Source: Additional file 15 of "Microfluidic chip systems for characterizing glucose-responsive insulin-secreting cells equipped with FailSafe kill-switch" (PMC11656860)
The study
The authors made a cell line from mouse pancreatic beta cells by interrupted reprogramming, then linked a drug-inducible kill-switch, HSV-thymidine kinase (TK), plus mCherry to the cell-division gene Cdk1 (FSβiPLCs). TK is meant to make dividing cells sensitive to the prodrug ganciclovir (GCV). They test the switch in microfluidic chips.

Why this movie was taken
It is the 50 µM GCV condition of a series at 0, 1, 20 and 50 µM. Cells are embedded in alginate gel in a central chamber (550 µm wide), separated by micropillars from two side channels carrying flowing medium, from which GCV diffuses in. Confocal time-lapse; printed clock 0.00 to 130.67 h; no scale bar. Left: mCherry (red, live cells). Middle: DAPI in the medium (blue, stains dead cells, leaves live cells unstained). Right: combined. Graphs below plot red area, blue area (µm²) and apparent cell viability (%) against time.

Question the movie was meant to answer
How do the live and dead cell signals behave over time and across the chamber at this GCV dose?

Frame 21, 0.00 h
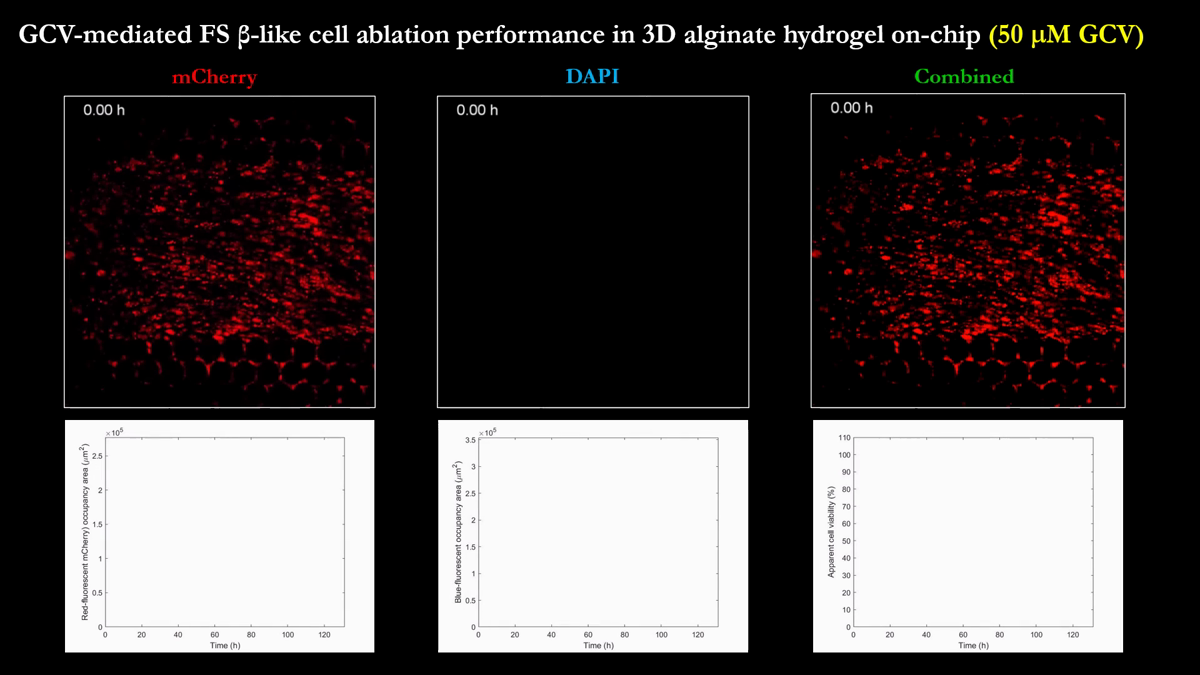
These beta-cell-derived FSβiPLCs carry their kill-switch on Cdk1, the kinase that drives entry into mitosis, so cells that cycle should make both TK and mCherry. TK adds the first phosphate to GCV and cellular kinases add two more. From other TK systems, the resulting nucleotide is built into new DNA and disrupts replication, so death mostly follows S phase and often lags exposure by a day or more. S phase may not be strictly required: post-mitotic neurons making TK constitutively were also damaged from 10 µM GCV, but were spared when TK was tied to the cell cycle (PMC8834506). Phosphorylated GCV can also pass to neighbours through gap junctions (PMC2898703). The experiment asks how fast and how completely 50 µM GCV kills a population in gel, when drug arrives by diffusion from both side channels and cells at the edges should meet it first.

At 0 h the population looks alive and untouched. Many mCherry-positive cells and small clumps fill the central chamber, and others sit among the micropillars along both flanks, nearest the medium. Expression is uneven, which could reflect cell-cycle stage, seeding density or depth in the gel. No nuclei are visibly stained by DAPI, consistent with intact membranes, although DAPI must also diffuse in, so its absence now cannot exclude a few dead cells. The graphs are still empty, so this frame sets only a visual baseline.

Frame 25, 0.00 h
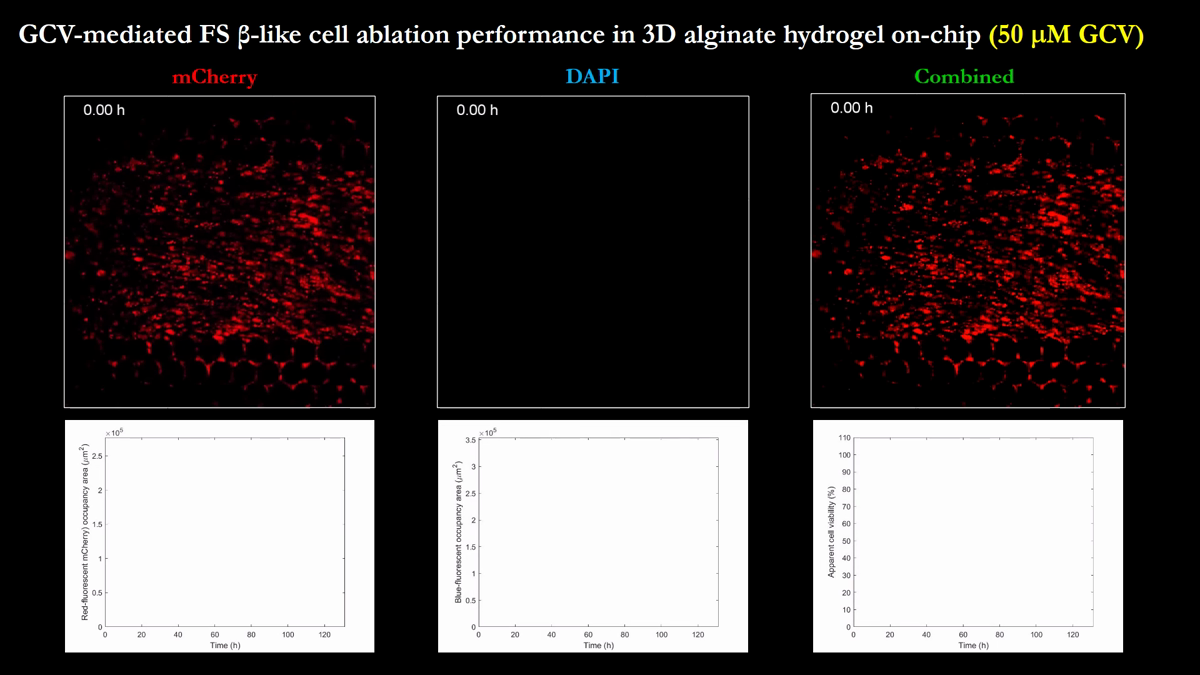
The cells have had no time to respond: the clock still reads 0.00 h, and the same mCherry-positive cells and clumps sit in the same places, with no DAPI-stained nuclei and empty graphs. This is the starting state held on screen, so the lack of change says nothing yet about resistance to GCV or about how fast the drug crosses the gel.

The held view does sharpen the baseline along the flanks. There, mCherry-positive cells fill the narrow gaps in at least two staggered rows of round micropillars. The outermost gap cells should lie nearest the flowing medium, although the side channels themselves cannot be made out, while cells at the chamber's midline are about 275 µm from the innermost pillars and further still from the channel. If GCV supply limits killing, DAPI should appear first in the outer gap cells; if entry into S phase limits it, death should probably appear scattered across the chamber.

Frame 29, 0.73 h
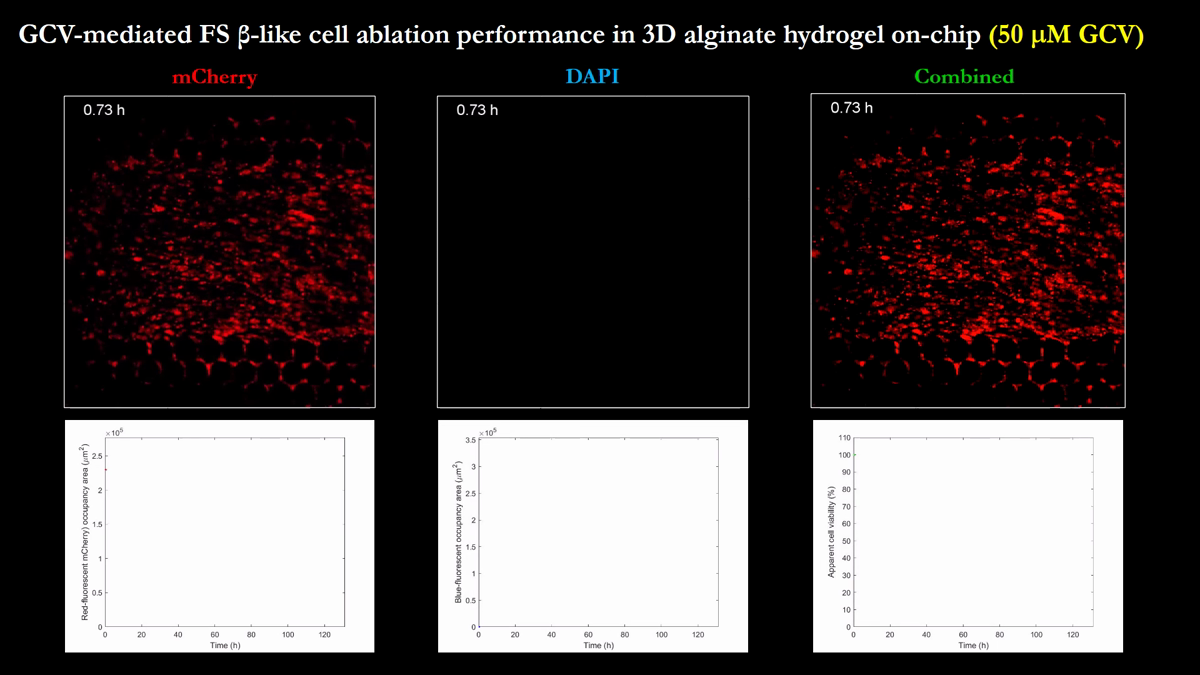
The population is still alive after 0.73 h, as expected if killing has to wait for cells to copy their DNA. The same clumps hold their places, and no DAPI-stained nuclei appear even beside the medium. Cells in the pillar gaps look slightly more distinct and some clumps have changed outline, but this is too little and too soon to read as growth or Cdk1 induction; slight gel settling or a focus change is more likely.

Drug supply may already be ahead of the response. A molecule as small as GCV typically crosses 275 µm of dilute hydrogel in minutes, so if flow began at 0 h, it has probably reached the midline. That weakens my earlier edge-first prediction: slow diffusion alone should not separate edge from centre by many hours. DAPI is similarly small, but its positive charge could slow it in negatively charged alginate, so a lag in staining remains possible.

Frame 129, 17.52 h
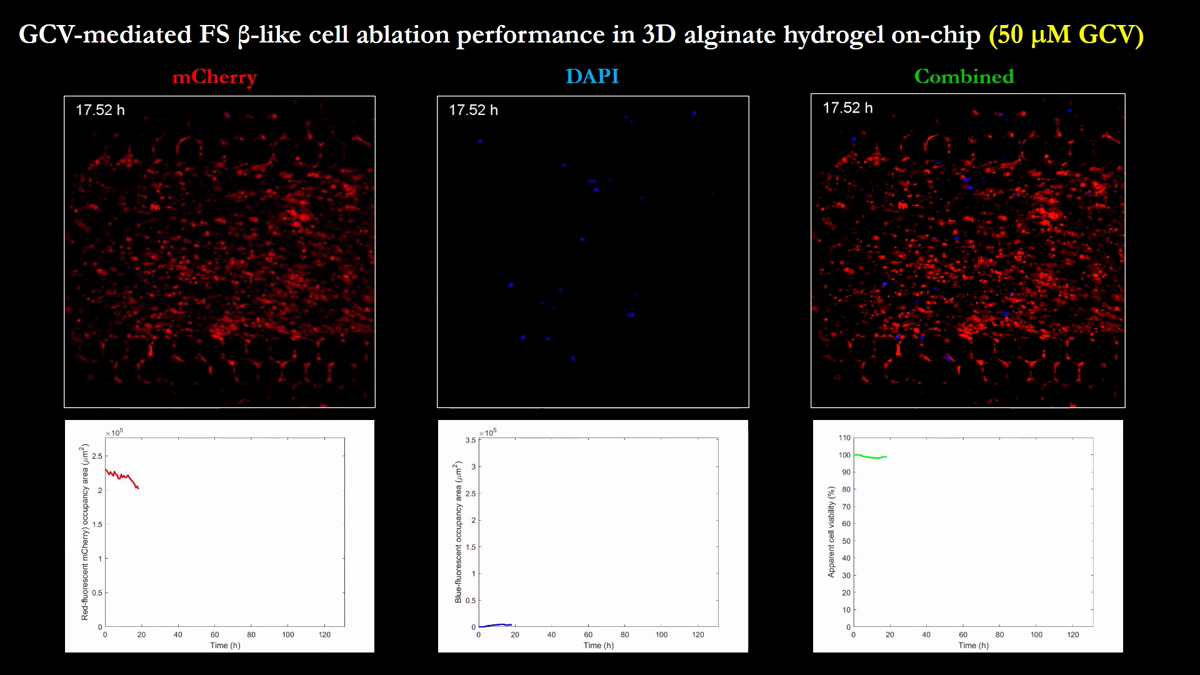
Killing has barely begun: a few cells have lost membrane integrity while most remain intact, and apparent viability stays near 98–99%. The first DAPI-stained nuclei appear by about 2–3 h in and beside the flanks, one shows near the midline at about 4–5 h, and several lie deep in the chamber by 10 h. The dye therefore reaches the interior within hours, and the sparse scatter at 17.52 h shows no edge-first killing. These earliest deaths probably reflect loading stress, since GCV killing usually needs longer.

Plotted mCherry area has fallen by roughly a tenth, mostly after about 14 h, and the brightest cells have dimmed most, while DAPI area remains tiny. Membrane rupture therefore cannot readily explain the loss. Cells may be shrinking or making less Cdk1-linked mCherry before they die. The 0 and 20 µM movies of this series show almost no such drop by this time, which argues against simple bleaching, but a focus change could contribute.

The gel itself is creeping along the chamber, from the crowded end toward the sparser one. Cells near the midline have been carried roughly 40 µm and those beside the pillars about 25 µm, while gap cells stay anchored, as expected if slight pressure pushes soft gel against wall drag. Cells outline some pillars more completely, perhaps by spreading along them.

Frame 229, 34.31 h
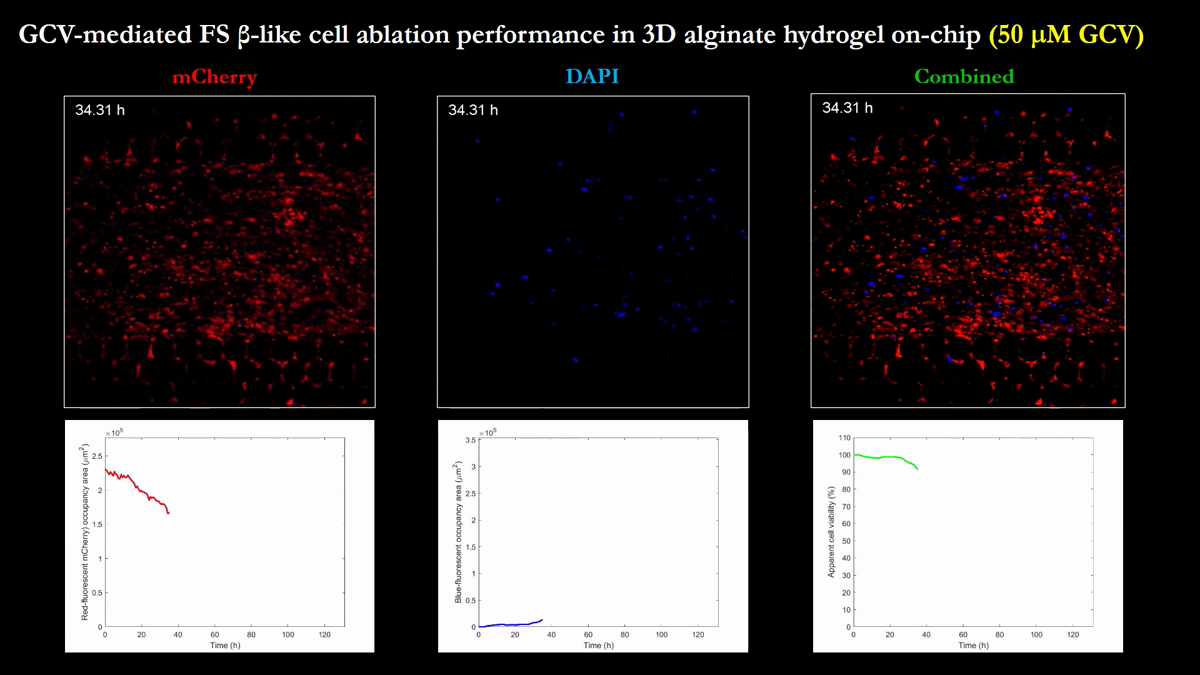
Death is now accelerating, probably as the first substantial group of cells succumbs to GCV damage acquired during DNA replication. Viability holds near 98–99% until about 25 h, then slides to about 92% as DAPI area climbs to about 0.13 × 10⁵ µm². This day-long lag fits S-phase-dependent killing. In the 0 µM movie of the series viability is still near 100% at this time, so culture stress alone is an unlikely cause. Newly stained nuclei appear mostly inside the chamber, especially toward its crowded end, with few in the pillar gaps. That argues further against drug supply setting the order of death; density could simply provide more targets, or favour bystander transfer.

mCherry area falls steadily to about 1.65 × 10⁵ µm², and the loss begins well before the DAPI rise. Cells are thinning out or shrinking while most still exclude dye, so viability calculated from areas probably lags injury. The gel keeps creeping at about 2 µm/h along the midline and brings further cells in at the crowded end, so the falling mCherry signal is not explained by cells simply leaving. Around some pillars, continuous outlines break into separate compact patches, suggesting retraction and weakening my earlier suggestion of spreading.

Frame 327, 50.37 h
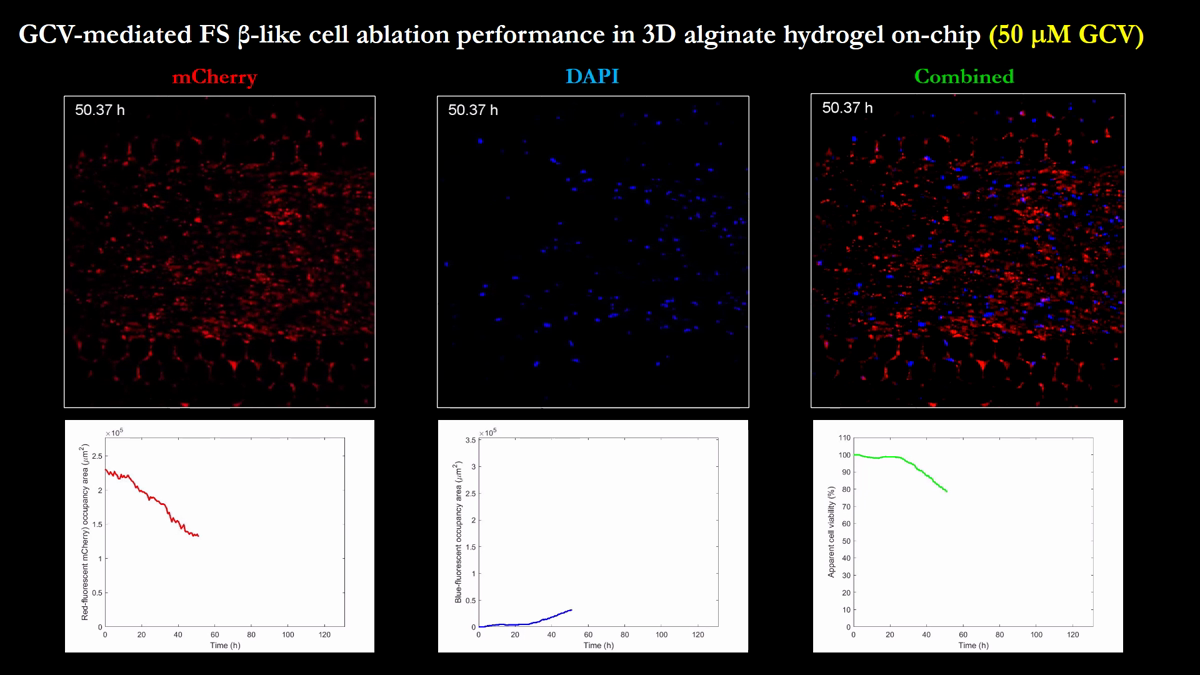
Killing has moved from a slow start to a steady loss of cells. Apparent viability falls almost linearly from about 92% to 79%, while DAPI area more than doubles to roughly 0.3 × 10⁵ µm². A gradual slope rather than a sudden collapse fits an unsynchronised population, with cells reaching S phase and accumulating lethal damage at different times. Stained nuclei persist and ride along with the creeping gel, which has carried the midline about 100 µm since the start, so the gel retains dead cells and DAPI largely records cumulative death.

New deaths spread through the chamber, still concentrated toward its denser end, with some now in the flanks. The dead share of the signal is slightly lower at the midline (about 15%) than near the inner edges (20–27%), but the pillar gaps, nearest the drug, are equally low. No killing front moves inward, so differences in cell cycle or TK level probably matter more than GCV access.

mCherry area drops to about 1.33 × 10⁵ µm², slowing after about 45 h while DAPI keeps rising. Loss of signal and rupture are now more closely matched than before 34 h. A few spots carry both signals, perhaps dying cells still holding mCherry, though cells overlapping in depth would look the same.

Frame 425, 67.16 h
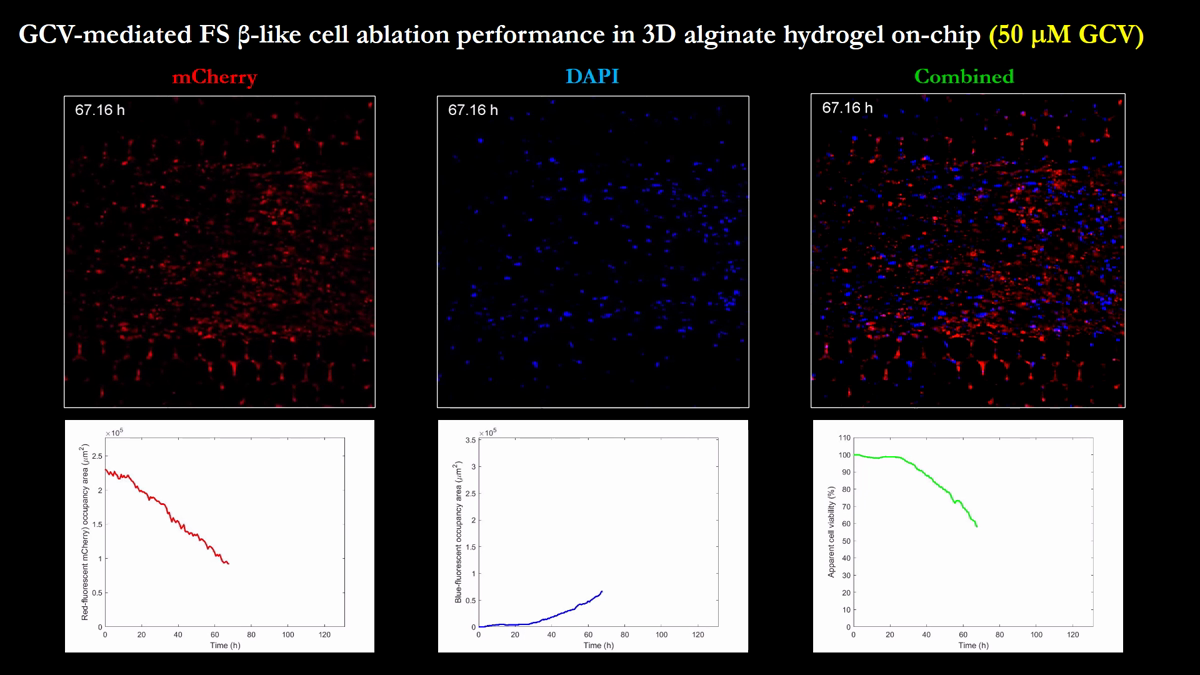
Killing is speeding up, so the almost linear decline I described at 50 h was only an early stretch of a steepening curve. DAPI area roughly doubles to 0.67 × 10⁵ µm², accumulating almost twice as fast as in the previous interval, and apparent viability drops from 79% to about 58%. Probably more cells have now passed through S phase with GCV present and accumulated lethal damage; bystander transfer could add to this, but these frames cannot separate the two.

mCherry area falls to about 0.92 × 10⁵ µm², only slightly faster than before. About half of the newly stained nuclei sat on detectable mCherry 5 h earlier, twice the chance level. Many cells therefore rupture while still making or holding the reporter, and the rest may be a backlog that had already shrunk or dimmed. The plotted viability matches live area divided by live plus dead area, so dimming alone also lowers it.

Dead nuclei now fill the chamber's length and width, still densest at the crowded end, where the creeping gel also carries cells in. Several bright mCherry-positive cells persist in the pillar gaps despite lying nearest the drug, perhaps because they cycle slowly.

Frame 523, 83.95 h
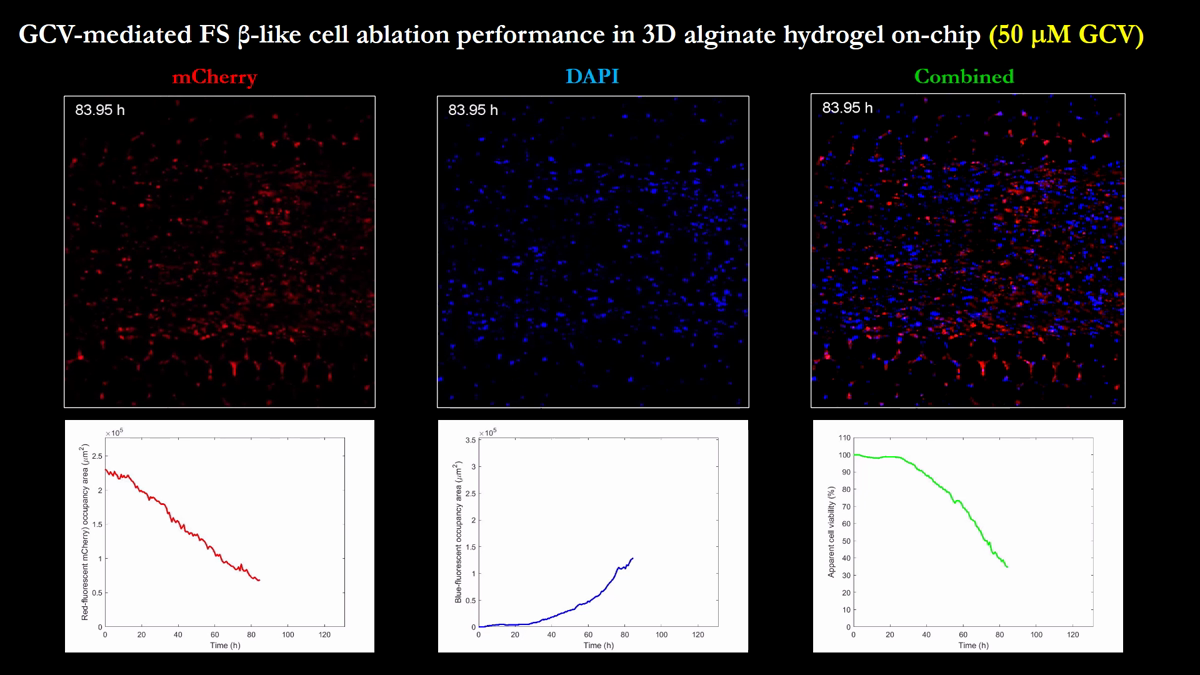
Most of the signal area now comes from dead cells: apparent viability passes 50% at about 72 h and reaches about 35%. DAPI area nearly doubles to 1.28 × 10⁵ µm², while mCherry area falls only from 0.92 to about 0.68 × 10⁵. Only about a fifth of the newly stained nuclei carried detectable mCherry 5 h earlier, close to chance and down from about half in the previous interval. This supports a backlog: most newly permeable cells had already dimmed below detection. Stained nuclei that swell or brighten could add to the DAPI gain, and cells carried in by the creeping gel add too.

DAPI pauses near 76–80 h, just after a brief mCherry upturn. A small focus or intensity shift is likelier than a real halt in death or regrowth, especially as both trends then resume.

Dead nuclei now spread more evenly, including the sparser end, as expected when slower cells accumulate damage too, although the gel has also shifted nuclei by about 100–150 µm toward that end. One flank's gap cells increasingly carry DAPI, some alongside mCherry, while the opposite flank keeps several bright, mostly DAPI-free cells. With both flanks beside medium, this difference argues for cell state over simple distance, though unequal flow remains possible.

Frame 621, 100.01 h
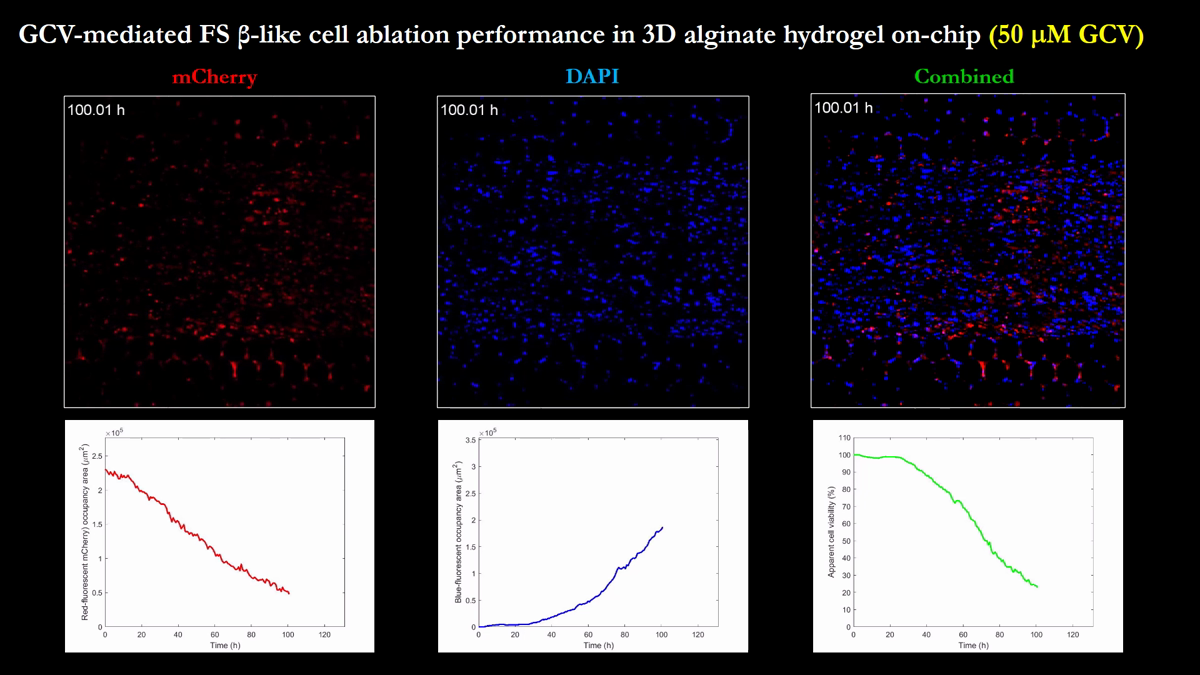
Killing continues but has stopped accelerating, with apparent viability falling from about 35% to 23%, roughly half the previous drop. DAPI area keeps rising at nearly its former rate, to about 1.85 × 10⁵ µm², while mCherry area eases to about 0.5 × 10⁵. mCherry has lost about a quarter of its remaining area in each of the last two intervals. A steady fractional loss suggests that the remaining cells stay vulnerable and the pool is shrinking, with no clear resistant plateau yet.

DAPI gains still exceed mCherry losses about threefold, so dimmed cells are probably still becoming permeable, though dead nuclei may also be brightening or swelling. Several flank cells that carried both signals now show mainly DAPI, as expected if mCherry leaks out after rupture. About half of the mCherry patches left in the flanks also overlap DAPI, well above chance, so mCherry no longer marks only intact cells.

mCherry-positive cells persist as a cluster inside the chamber, along one inner edge, and in nearby pillar gaps. The cluster has been carried along with the gel, whose creep has now slowed to below 1 µm/h, while gap cells have stayed put. Persistence at such different distances from medium fits slow cycling or low TK better than poor GCV access.

